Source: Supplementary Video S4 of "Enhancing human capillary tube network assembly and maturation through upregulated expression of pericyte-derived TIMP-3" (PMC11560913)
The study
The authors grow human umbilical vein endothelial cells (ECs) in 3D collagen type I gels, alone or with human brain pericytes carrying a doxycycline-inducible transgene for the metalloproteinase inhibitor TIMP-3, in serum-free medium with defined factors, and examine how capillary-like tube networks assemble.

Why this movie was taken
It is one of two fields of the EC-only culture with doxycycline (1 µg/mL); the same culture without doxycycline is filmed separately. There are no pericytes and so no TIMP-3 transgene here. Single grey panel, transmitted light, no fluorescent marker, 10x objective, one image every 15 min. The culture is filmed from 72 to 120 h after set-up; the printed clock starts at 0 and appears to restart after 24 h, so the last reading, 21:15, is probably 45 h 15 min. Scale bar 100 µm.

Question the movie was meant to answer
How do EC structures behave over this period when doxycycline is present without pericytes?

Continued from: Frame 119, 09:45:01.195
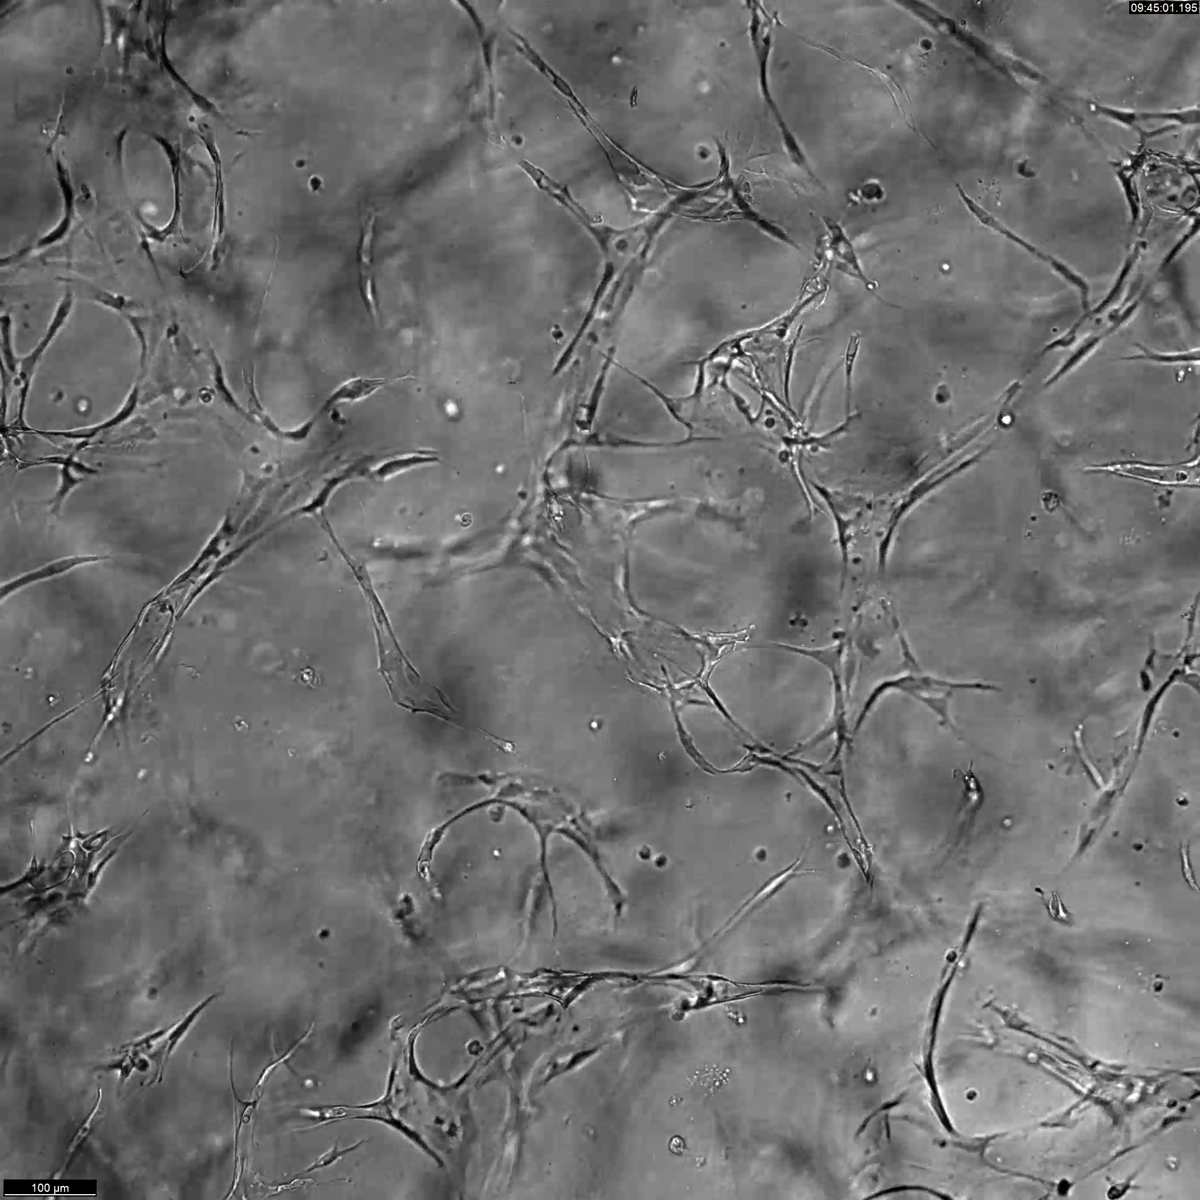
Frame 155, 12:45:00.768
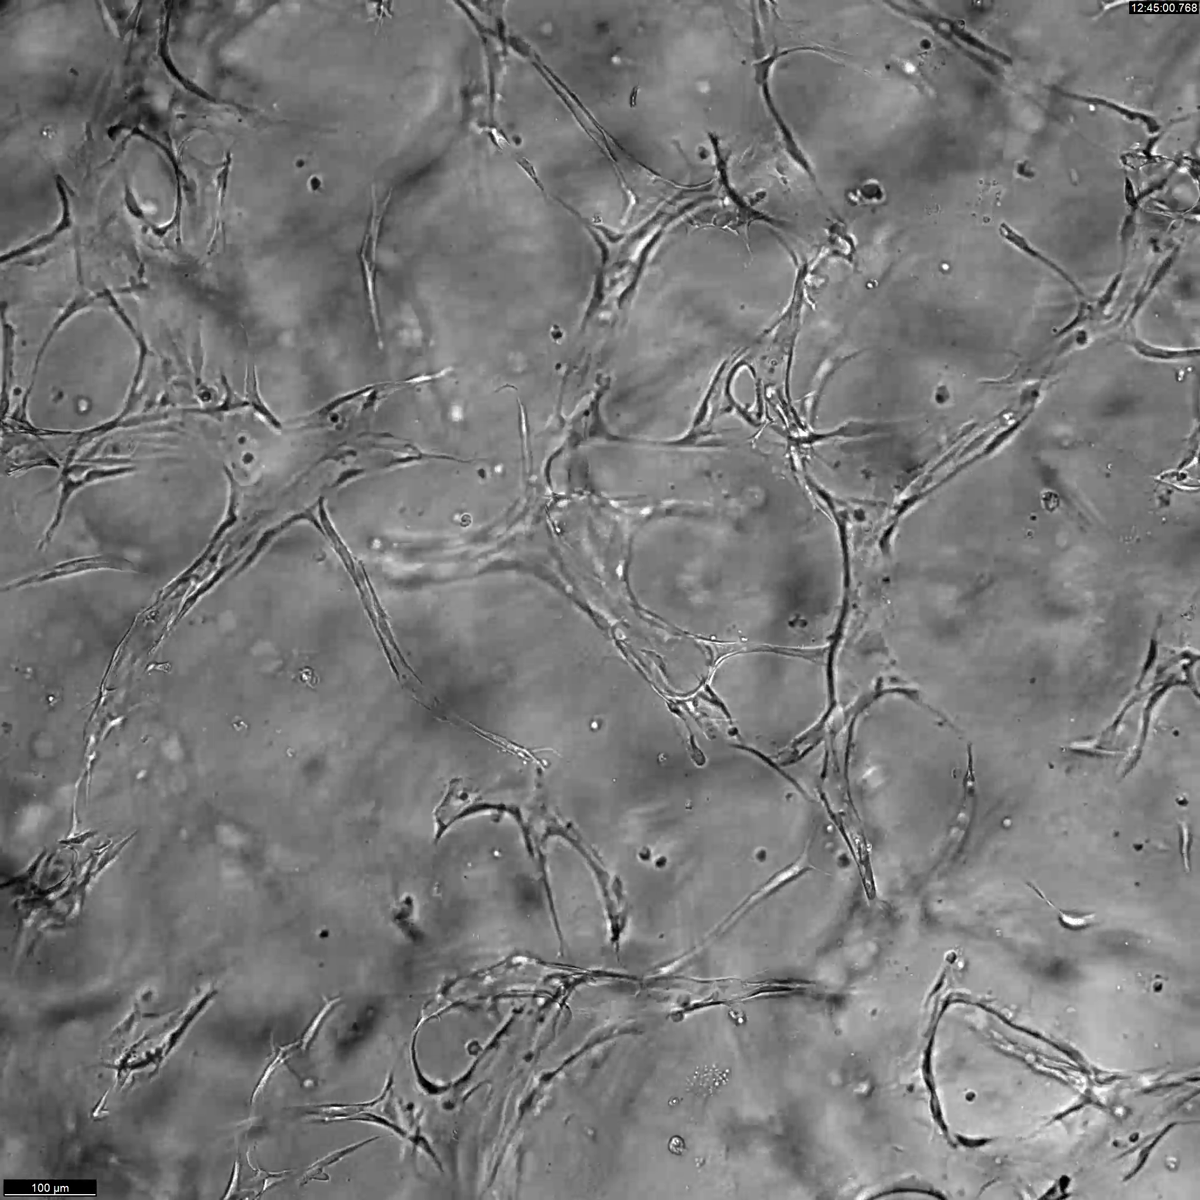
The ECs are closing new loops while older links fail, and the clearest gains come where two ends grow towards each other. At lower right, the bright cluster's broad, probing arm meets the upper part of the curved cord about halfway through the interval. The contact then straightens into a firm corner around an enclosed space, while the cord's free tip shrinks to a stub. On the central network's right side, the arched branch withdraws its sideways arm and extends the downward one to an isolated cell, which aligns with it into one smooth arc. This suggests cells polarising along the anchored contact and pulling on it, possibly guided by strained collagen.

The small loop I described as closed has reopened: its lower wall detaches and recoils into a blunt knob, so that repair was only temporary. At left, the smooth curve also parts. At upper right, the separated cell draws its rear in behind its lower contact, supporting directed migration. Under doxycycline, ECs still form multicellular connections, but without pericytes many remain unstable.

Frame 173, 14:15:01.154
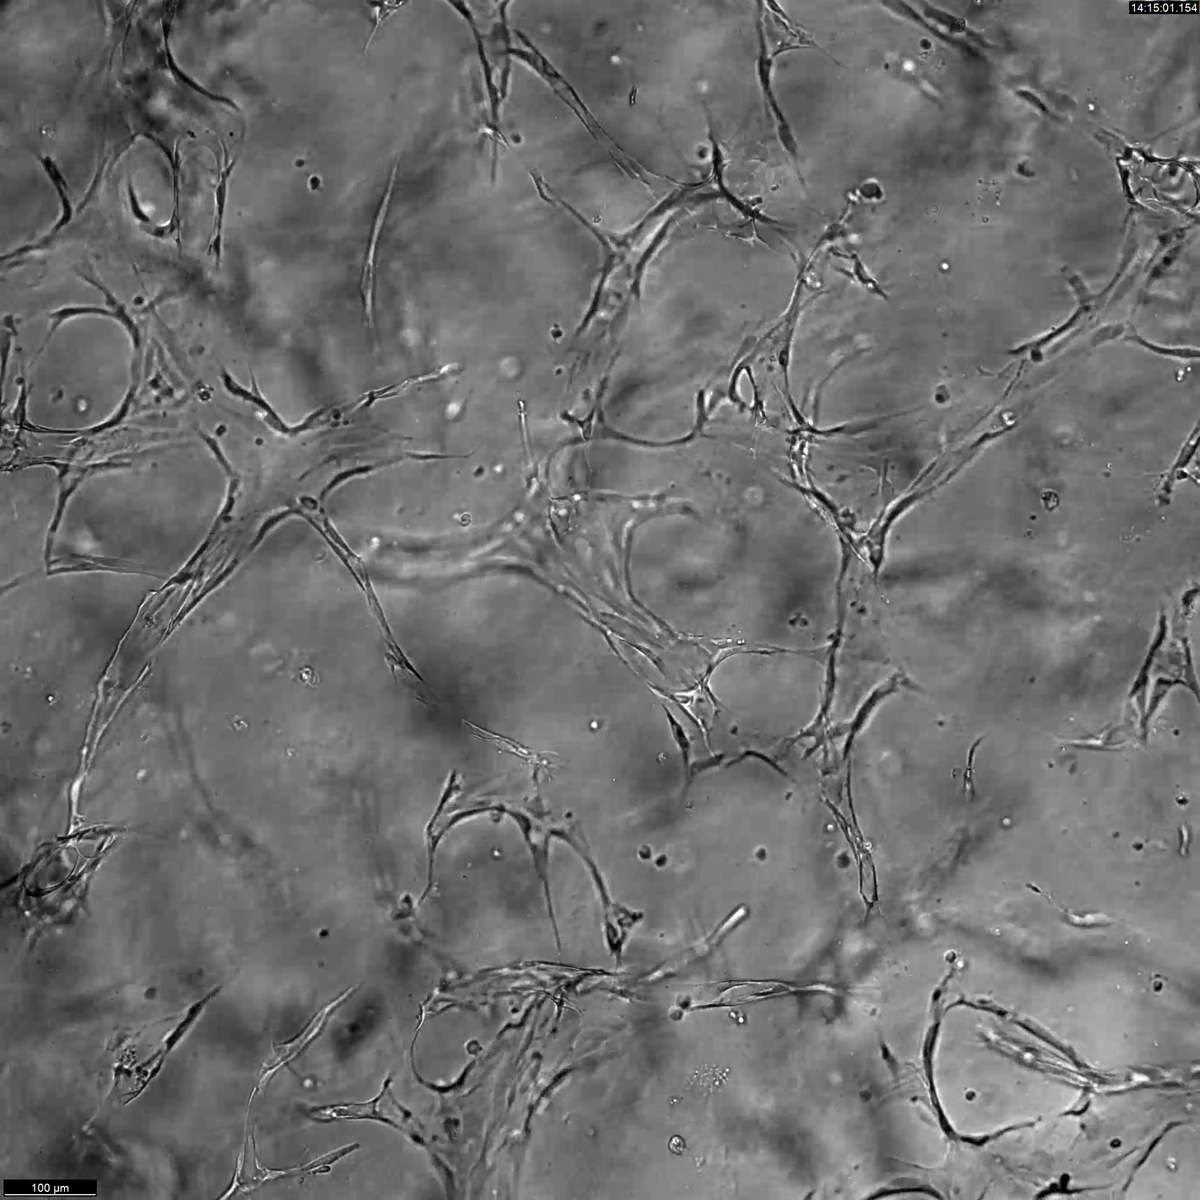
The ECs let go of several weak links while growing others, so the overall balance of gain and loss barely shifts. The smooth arc I described on the central network's right side did not last: the thin process between its two cells disappears in the first half of the interval. The branch then thickens behind a small forked tip, and the other cell shortens into a spindle, as expected when a strained contact fails and contractile ends recoil; some of its tail may have left focus. The long cord left of centre also parts, leaving its far end isolated, and two sprouts, at upper right and lower centre, shorten into blunt stubs.

Gains happen alongside these losses. The recoiled knob below the central network sharpens into a triangle and meets an arched strand late in the interval. At left, a downward process bends into a corner that joins a neighbouring strand, apparently closing a new space against the thick cord, and the arched segment grows an arm down to a small cell. With doxycycline present, protrusion continues, while anchorage probably determines which contacts survive.

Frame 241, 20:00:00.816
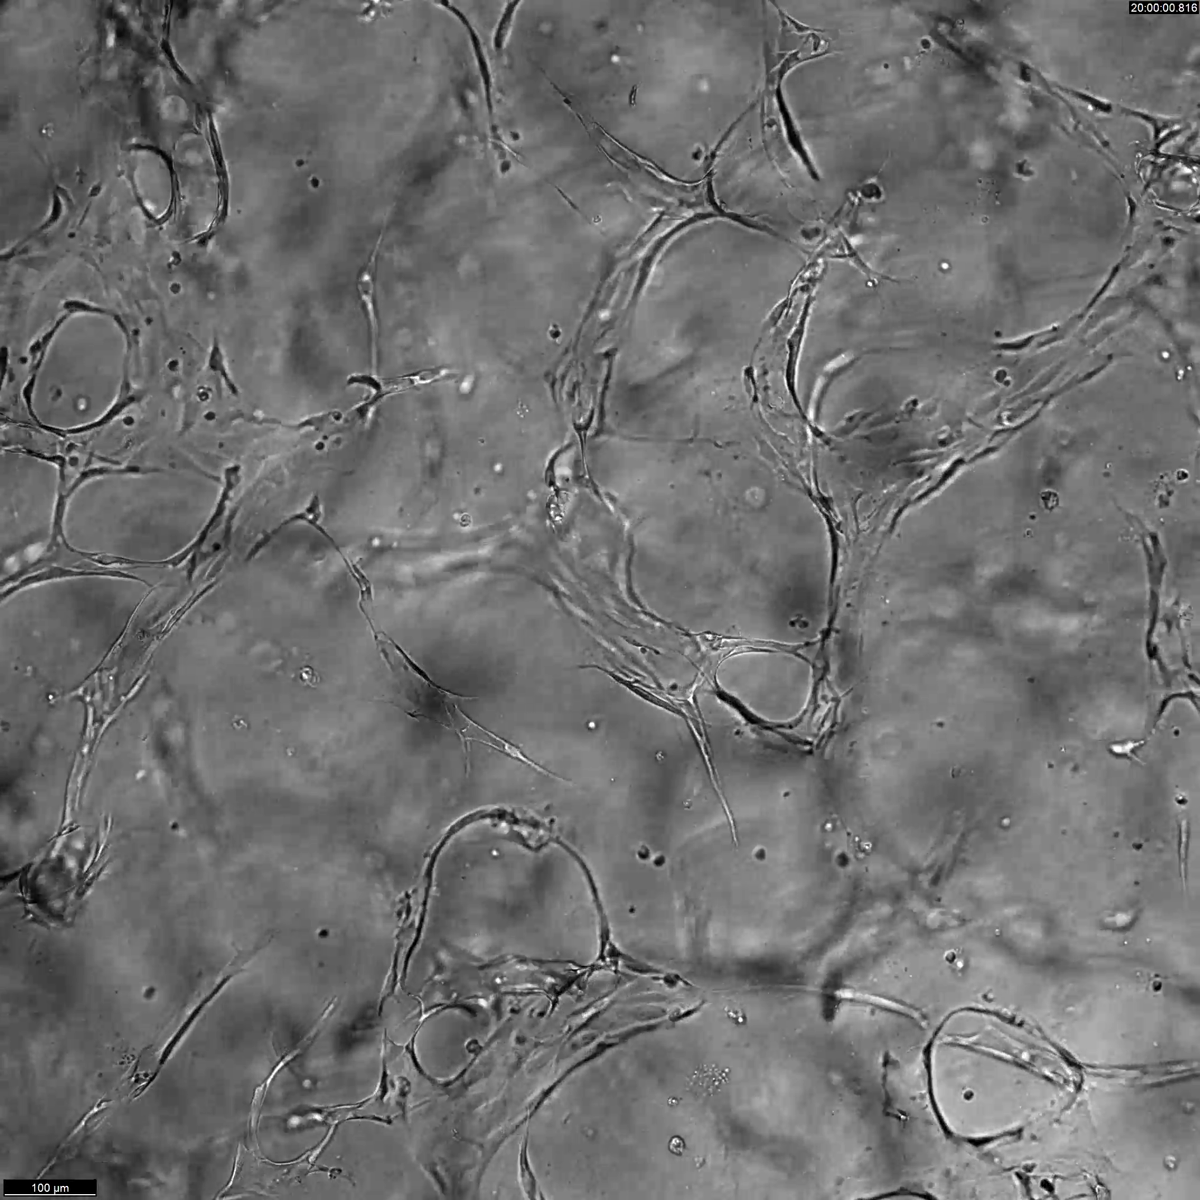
The ECs now favour closed, smooth-walled loops over free ends. On the central network's lower side, cells draw the triangle and arched strand into one continuous rim within about two hours, and this loop, unlike the earlier one here, persists. Meanwhile the downward sprout thins and withdraws entirely, while the triangle sends out a new long process. The corner at left rounds into a smooth loop, supporting my earlier reading that it closed, and the older loop just above it, called the left oval from here on, gains a clean, continuous rim. Probably, joined cells share actomyosin tension along a curved, well-anchored rim. Each enclosed space could be intact collagen or a matrix-free lumen.

Below, the arched segment loses its middle process and plants both feet on the lower network. The spindle cell at the lower network's far end advances steadily, its tail thinning, until late on its front reaches or overlaps the lower-right loop. The cross-link across the central network swaps partners rather than failing: it lets go of its upper contact within about half an hour, meets the right-hand strand lower down within another hour, and thins to a thread by the end. One upper cord does part from its far attachment. Under doxycycline without pericytes, assembly therefore continues alongside pruning.

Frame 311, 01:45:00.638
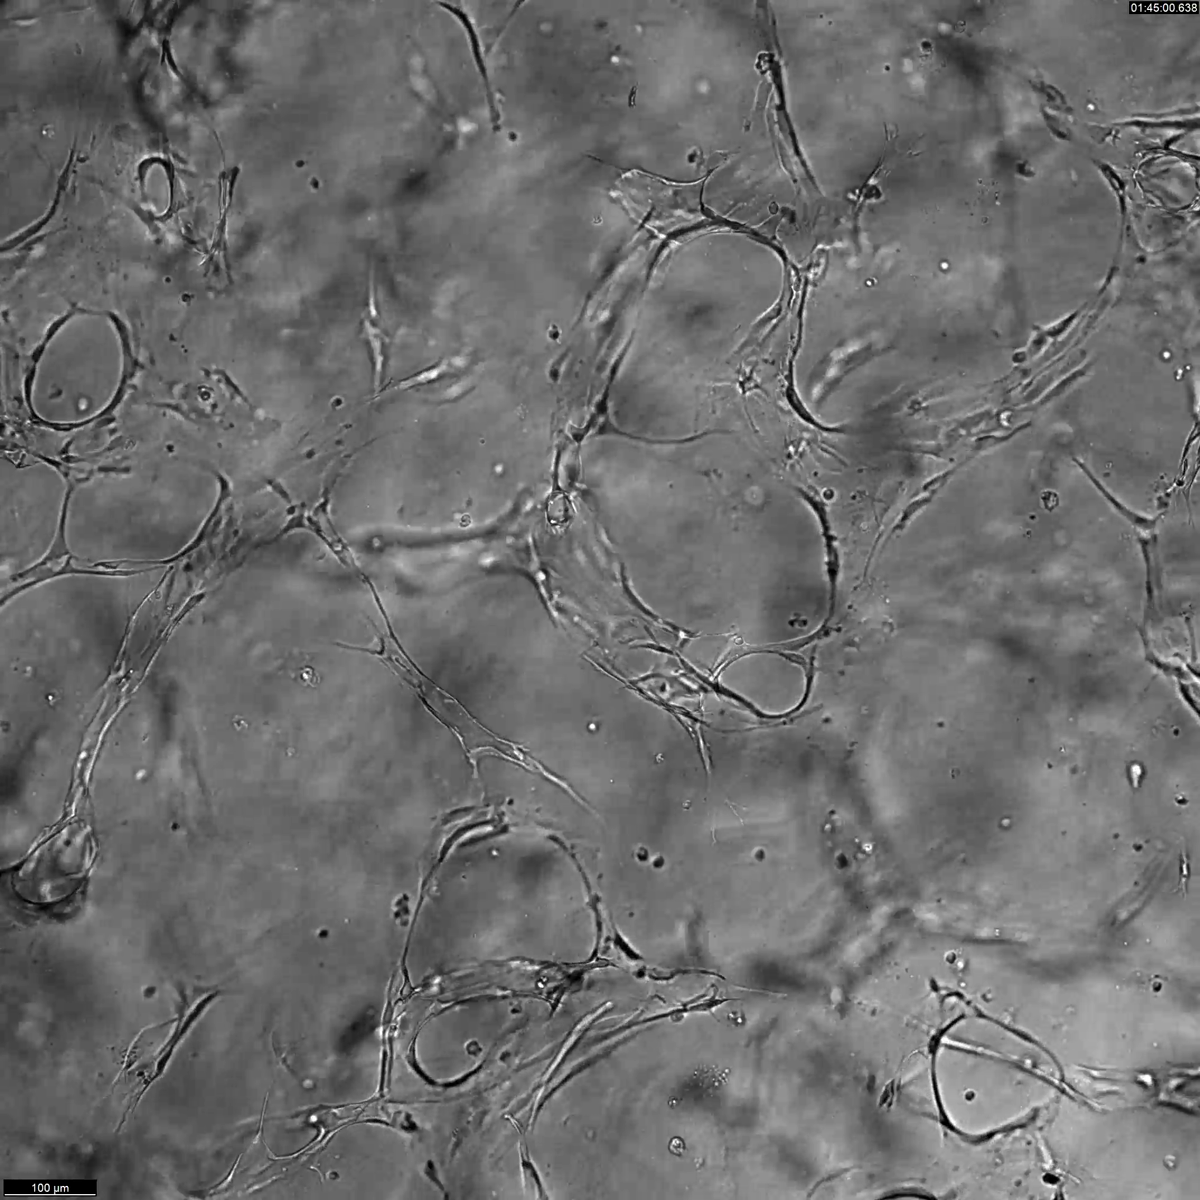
The ECs keep most closed loops while free ends and cross-links turn over. The small loop below the central network persists with a thinner rim, and the left oval and the loop beneath it also hold, whereas the triangle's new long process retracts. The enclosed spaces are tightening: the lower-right loop loses about a tenth of its area, and a smaller one at upper left about a third. At the top, cells first draw a slender branch back into a broad fan, then the upper rim joins the right-hand strand in one smooth arch.

The strongest gain is left of centre: after looking thin or interrupted, the cord becomes continuous from the left network and grows a branch down to the arched segment. Its paired edges could be a lumen or aligned cells.

The spindle cell moves onto the lower-right loop, supporting my migration reading, and as its trailing process withdraws the bridge to the lower network is lost. The long parallel-edged cord also parts from the central network, whose right wall opens. Near the right edge, a cell detaches and rounds up, perhaps dying. Under doxycycline, EC assembly continues, with unstable links and no general collapse.

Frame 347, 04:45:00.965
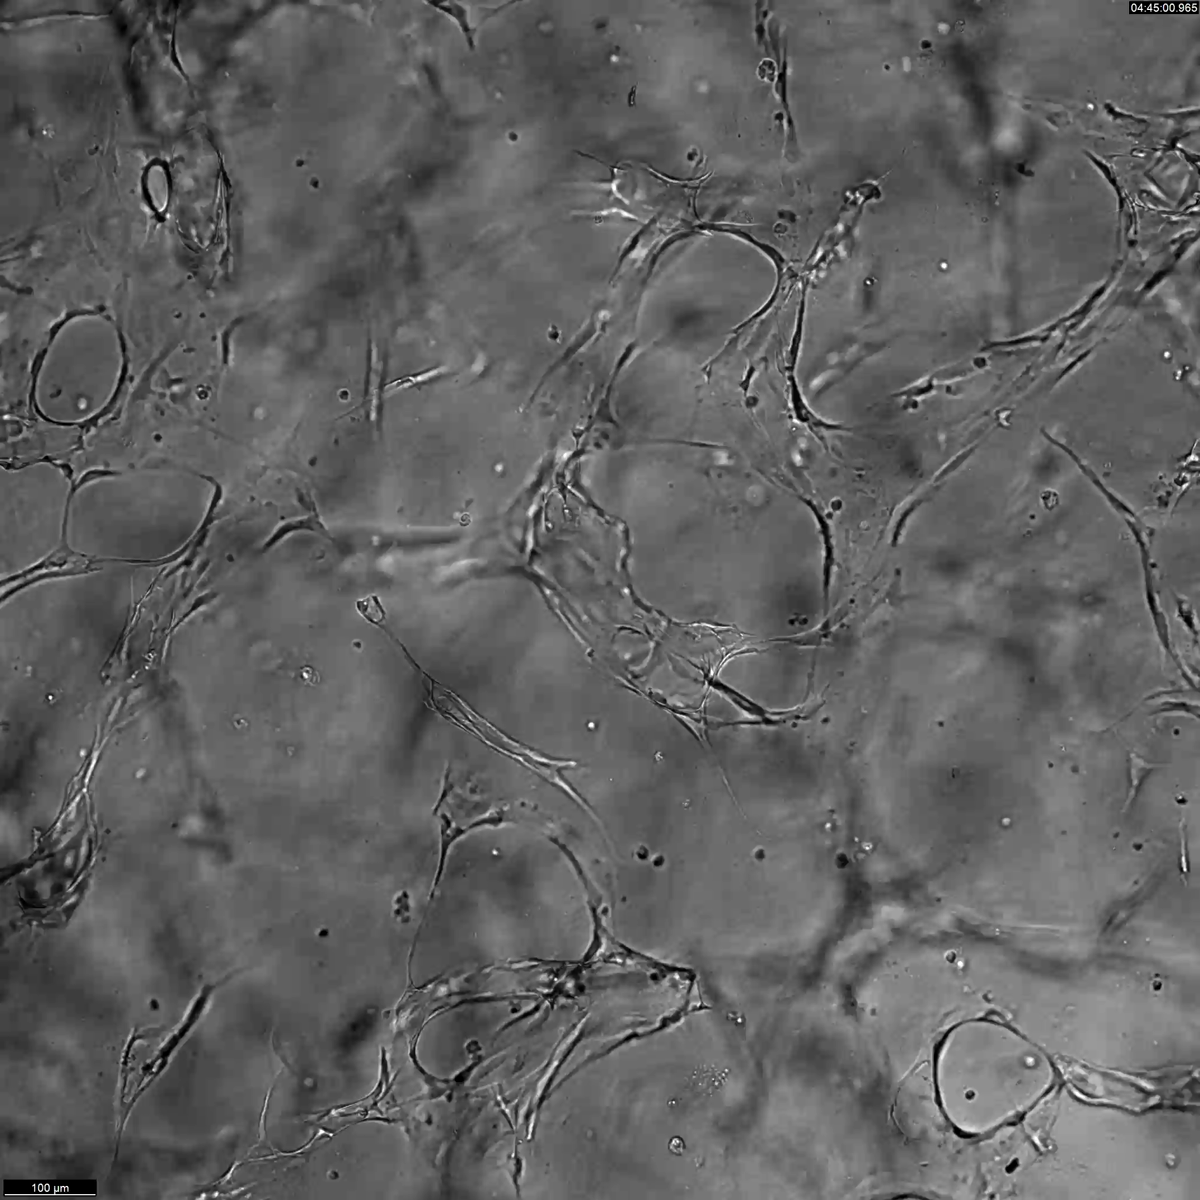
The ECs are rounding off some loops while weaker spans fail, consistent with tension favouring well-anchored rims. At lower right, the process crossing the loop draws back steadily into the cord on the right, and most of the spiky outer arms also retract, leaving a smooth, rounded rim with one thin arm outside it. Early on, the lower network's two right-hand strands join at their tips, enclosing another space. The left oval holds.

The long parallel-edged cord, which had parted from the central network, extends a thin process that within about an hour reaches or overlaps the network's lower right corner. The contact lasts roughly an hour, then thins and withdraws, so this too was a transient link.

Around mid-interval, the branch left of centre loses its upper attachment. Its freed end recoils into a small knob while its lower end extends alongside the arched segment, whose left leg thins. Slightly later, the small loop below the central network loses most of its right wall, so even that longer-lived loop was not stable. Meanwhile a sprout thickens at the network's upper right.

I suggested the rounded cell near the right edge might be dying, but it respreads into a small, pointed cell, so its rounding was reversible. ECs thus remain viable and motile under doxycycline, though many links stay fragile.

